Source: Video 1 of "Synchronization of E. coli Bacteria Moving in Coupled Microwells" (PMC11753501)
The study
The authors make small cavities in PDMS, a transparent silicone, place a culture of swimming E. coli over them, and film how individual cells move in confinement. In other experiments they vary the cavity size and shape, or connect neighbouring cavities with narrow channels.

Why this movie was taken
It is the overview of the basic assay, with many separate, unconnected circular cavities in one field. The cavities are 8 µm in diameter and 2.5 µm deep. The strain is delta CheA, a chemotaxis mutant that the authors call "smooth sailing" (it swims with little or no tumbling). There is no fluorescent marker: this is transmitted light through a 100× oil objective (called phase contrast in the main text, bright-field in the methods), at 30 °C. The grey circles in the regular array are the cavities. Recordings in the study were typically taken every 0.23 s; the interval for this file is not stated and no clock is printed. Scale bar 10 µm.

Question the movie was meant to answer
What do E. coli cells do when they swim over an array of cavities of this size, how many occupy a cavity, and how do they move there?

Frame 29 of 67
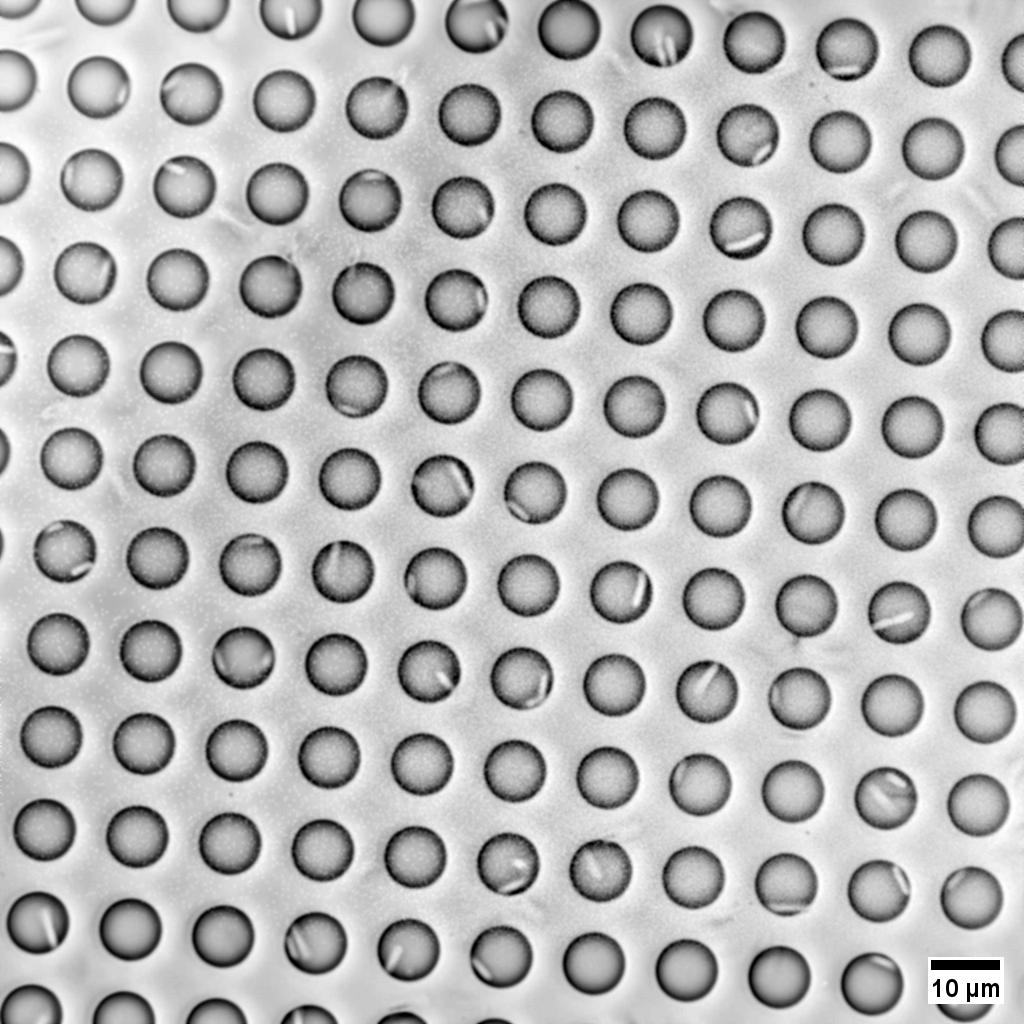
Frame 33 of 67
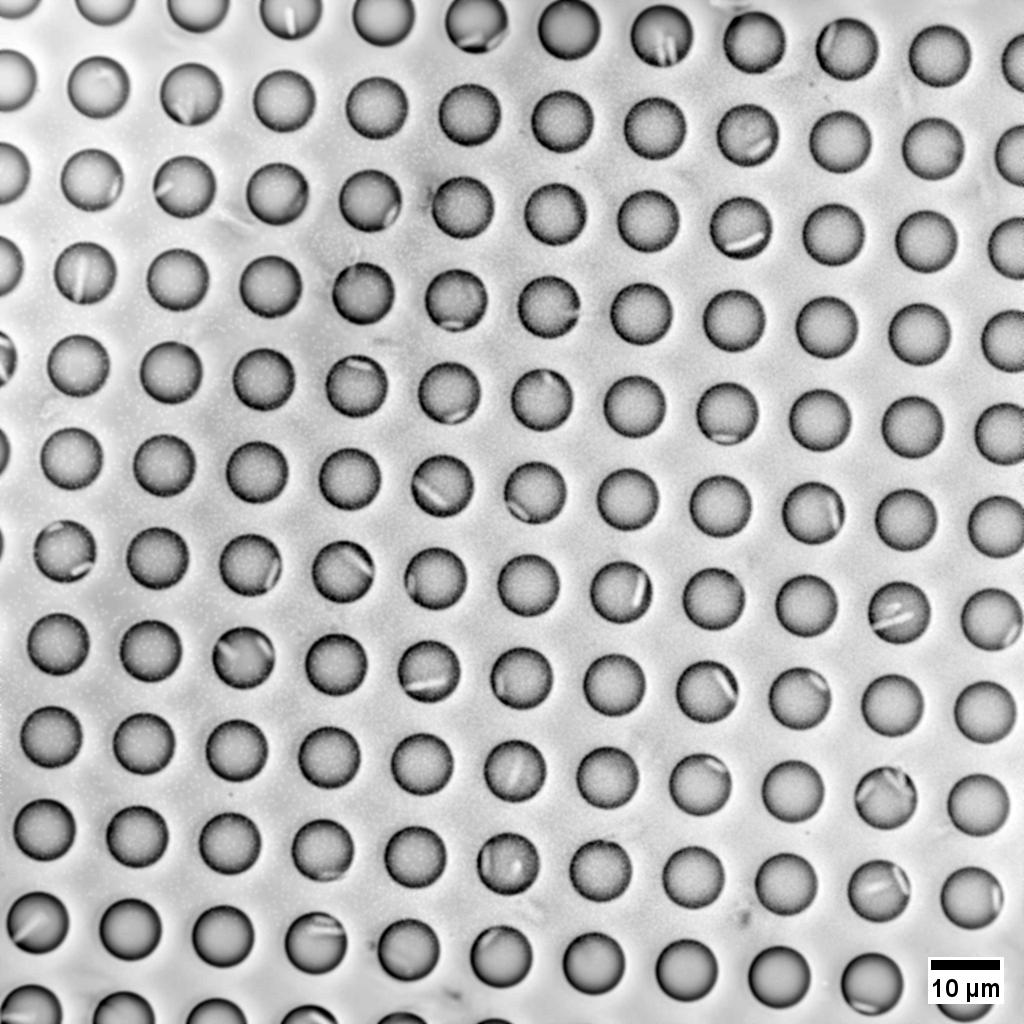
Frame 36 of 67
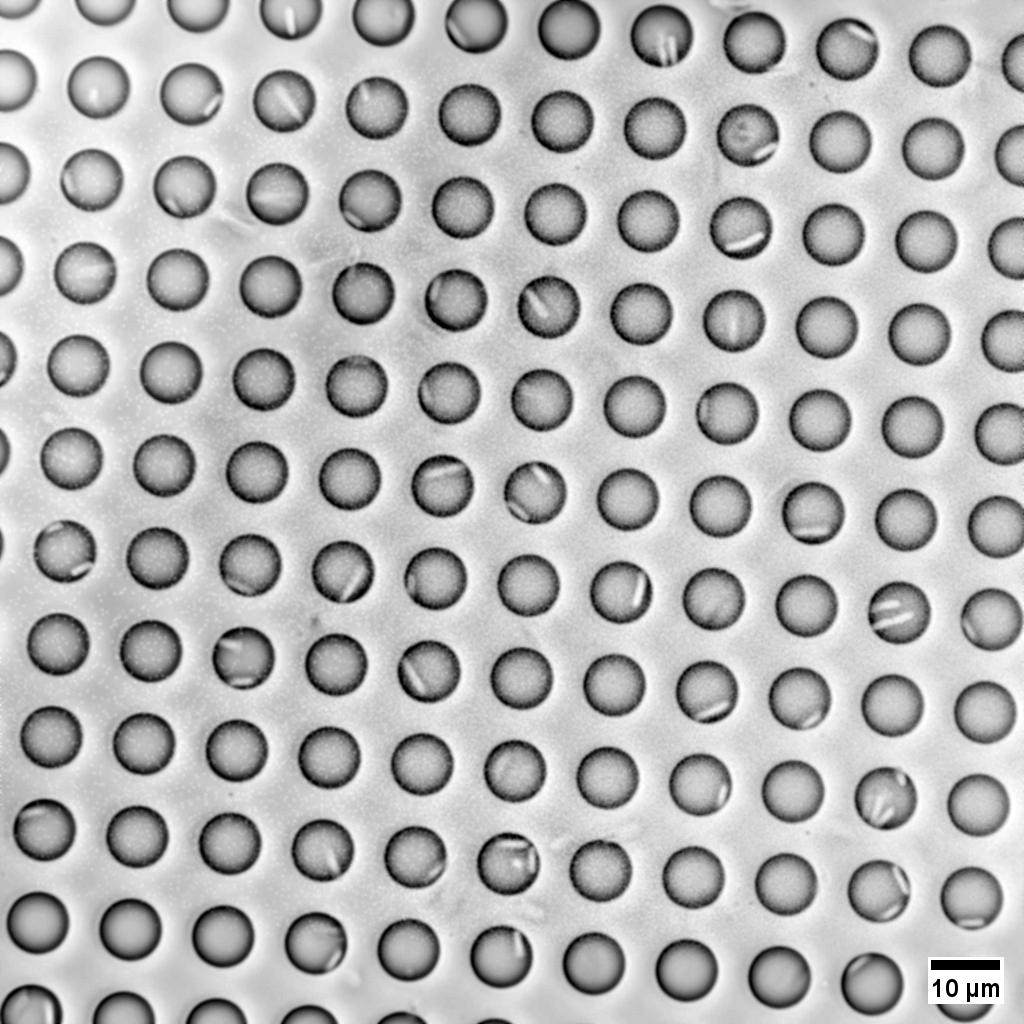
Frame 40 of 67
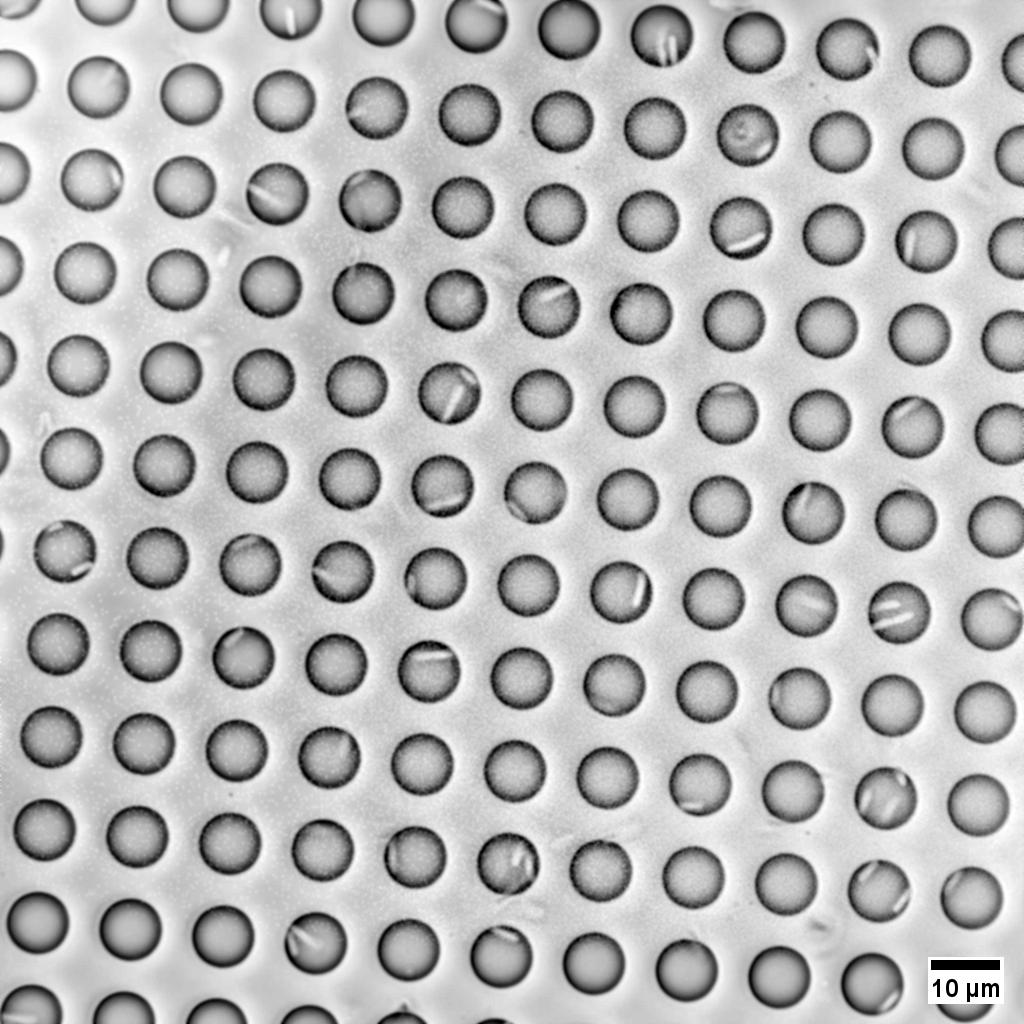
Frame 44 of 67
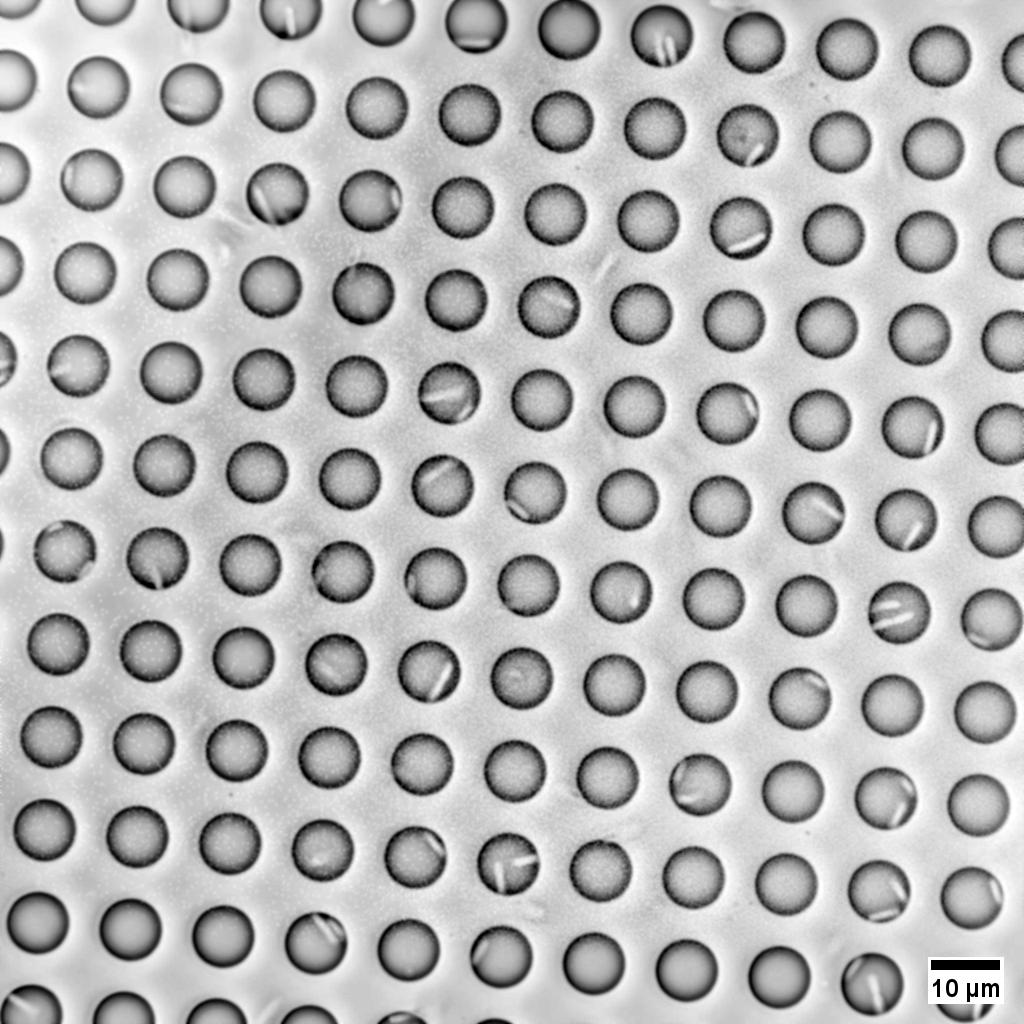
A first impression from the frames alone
Clockwise runners that turn back all seem to do so at the top of their cavity. The cavities are nominally circular and identical, so reversals should occur anywhere along the wall. All four clockwise-to-counterclockwise turns in the notes begin at the top: near frames 30, 36, 47 and 54. The pair that broke up into a counterclockwise runner (frames 14-17) was also pressed into a top wall. Several fades, one visible exit and a stall of about fifteen frames were noted at the top or upper right. In the close-up, the second top-row cell goes from the top (29) to the left wall (31-34) and lower left (36), and the first goes from the top (46) to the left and lower left (48-51). A shared preferred angle suggests a hidden asymmetry, such as slow flow over the cavities, tilted or tapered walls from moulding, or a tilted sample. The number is small, and the notes were not scored blind to angle.

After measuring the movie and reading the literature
Four turn-backs at cavity tops, cause unproven
In this one field of round microcavities, 4 of the 4 clear cases of a lone bacterium running clockwise and then turning back along the wall happened near the top of the cavity, but four cases from one movie, with none in the other movies scored, are too few to say the top is special.

The test this idea needs most, independent turns in another recording, could not be made: four other movies (seven wells, about 198 clockwise revolutions) contain none. They were probably chosen for steady runners.

Most cells in these cavities run clockwise along the wall. The first reader noticed that the few that turned back did so at the top. Those turns are real. Angle-time kymographs of 107 cavities, an automatic detector without angle preference and frame strips recover all four: c15 at frame 29, c102 at 36, c14 at 46, c84 at 53. All four lie at 246-321 degrees, where 270 is the top, and each cell backs up by 123-216 degrees. They come from 105.5 lone clockwise revolutions. A fifth candidate, c52 at frame 16, is also near the top, but a second cell is there three frames later. A pair in c5 also breaks up at the top.

The wider claim fails. Clockwise tracks are lost evenly round the wall (59 losses, p = 0.86), and the pooled slowing at the upper right is due mainly to two stalled cells. Other stalls lie at the right and bottom. Of ten cells already counterclockwise when first seen, six start away from the top. Two cells, c68 and c47, back up from the bottom, off the wall, and the detector missed them. The four turns give p = 0.03 in the very set that suggested the idea; adding c52 and c5 lowers it to 0.0011, admitting every ambiguous event raises it to 0.18.

Is the top upstream? Objects between cavities have a weak downward bias, but they include swimmers, the offset does not grow with time lag, and slow objects do not drift. Inside the wells, runners show no down-flow: the term is -1.45 degrees per frame (-2.9 to 0.08), while an imposed flow is detected. Flow just above the mouths remains untested. The imaged cavity ring is asymmetric, but not up-down.

The paper calls counterclockwise cells rare, suggests wall slip and filters out segments not mainly clockwise; it reports no turns or angles. Its pooled map has no evident hot spot at the top. Turning back without motor switching is known in another non-tumbling E. coli mutant. That could explain the turns, but flagella are invisible here, so it is inferred.

My reading: four real turn-backs of a known kind, whose shared angle is more likely chance than a hidden asymmetry. Rotating the chip, adding tracer beads and scoring longer recordings would settle it.

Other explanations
1. Slow flow with the top as upstream wall (about 12%). FOR: objects between cavities have a weak downward bias: lag-1 correlation dy +1.9 +/- 0.4 px, same sign in all quadrants and both halves; moving dark objects 31 down, 18 up. AGAINST: they include swimmers; the offset does not grow with lag (2.3 at lag 2, 1.3 at lag 3); slow objects do not drift (-0.01 +/- 0.18 px/frame). Inside wells the down-flow term in CW speed is -1.45 deg/frame (95% interval -2.9 to 0.08), i.e. none or of the opposite sign; an imposed 5 deg/frame is picked up (-1.35 to 3.65). This excludes appreciable down-flow at the runners' depth, not flow just above the mouths. No tracer beads exist in the movie.
2. Tilted or tapered walls, or sample tilt (about 10%). FOR: the average empty well has its dark ring offset about 2 px and darkest at lower left. AGAINST: that axis is not up-down and may be oblique illumination; stage drift is at most 0.3 px. Wall shape cannot be measured here.
3. Detection artefact (about 5%). AGAINST: cells are tracked at all angles, contrast is lowest at the left, turns are visible by eye. But the detector did miss two off-wall back-ups, so non-top events may be undercounted.
4. Wall slip, the source's idea for rare CCW cells (about 3%). A fixed slip wall does not by itself explain a cell that reverses after several CW laps in the same well (c14, c15).

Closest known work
Nearest: PMC7326100 (opened, parts read). delta cheY E. coli, also smooth swimmers, back up when jammed as filaments roll to the other pole without motor switching, with or without body rotation about a pinned head; the abstract says bulk-grown cells do it too. Same: turn-back in a non-switching strain. Differs: swarm/sandwich, labelled flagella, no round wall, no preferred place.
PMC11753501 (source, opened): same cells and wells; rare CCW cells, no turns or angle.
PMC4438609 (opened, passages): simulated wall slip sets CW or CCW circling; no reversal event, no cavity.
PMC6668461 (rheotaxis; abstract only): a possible flow route.
Left as new: turn-backs of lone delta CheA wall-runners in microwells (4 seen), and their shared angle, which is not established. Searches returned no report of a preferred wall angle.

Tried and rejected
Per-sector CW speed: apparent slowing at upper right (0.83 pooled) vanished in per-run medians (1.03). Within-run speed fit for flow: no down-flow. Losses and starts by sector: no significant cluster. First tracker missed or fragmented known turns; the lone-cell detector recovered all four but missed off-wall back-ups in c68 and c47. Cavity-ring asymmetry: axis does not match. Flow from bright objects: too few moving tracks (11). Edge-cut cavities not scored.

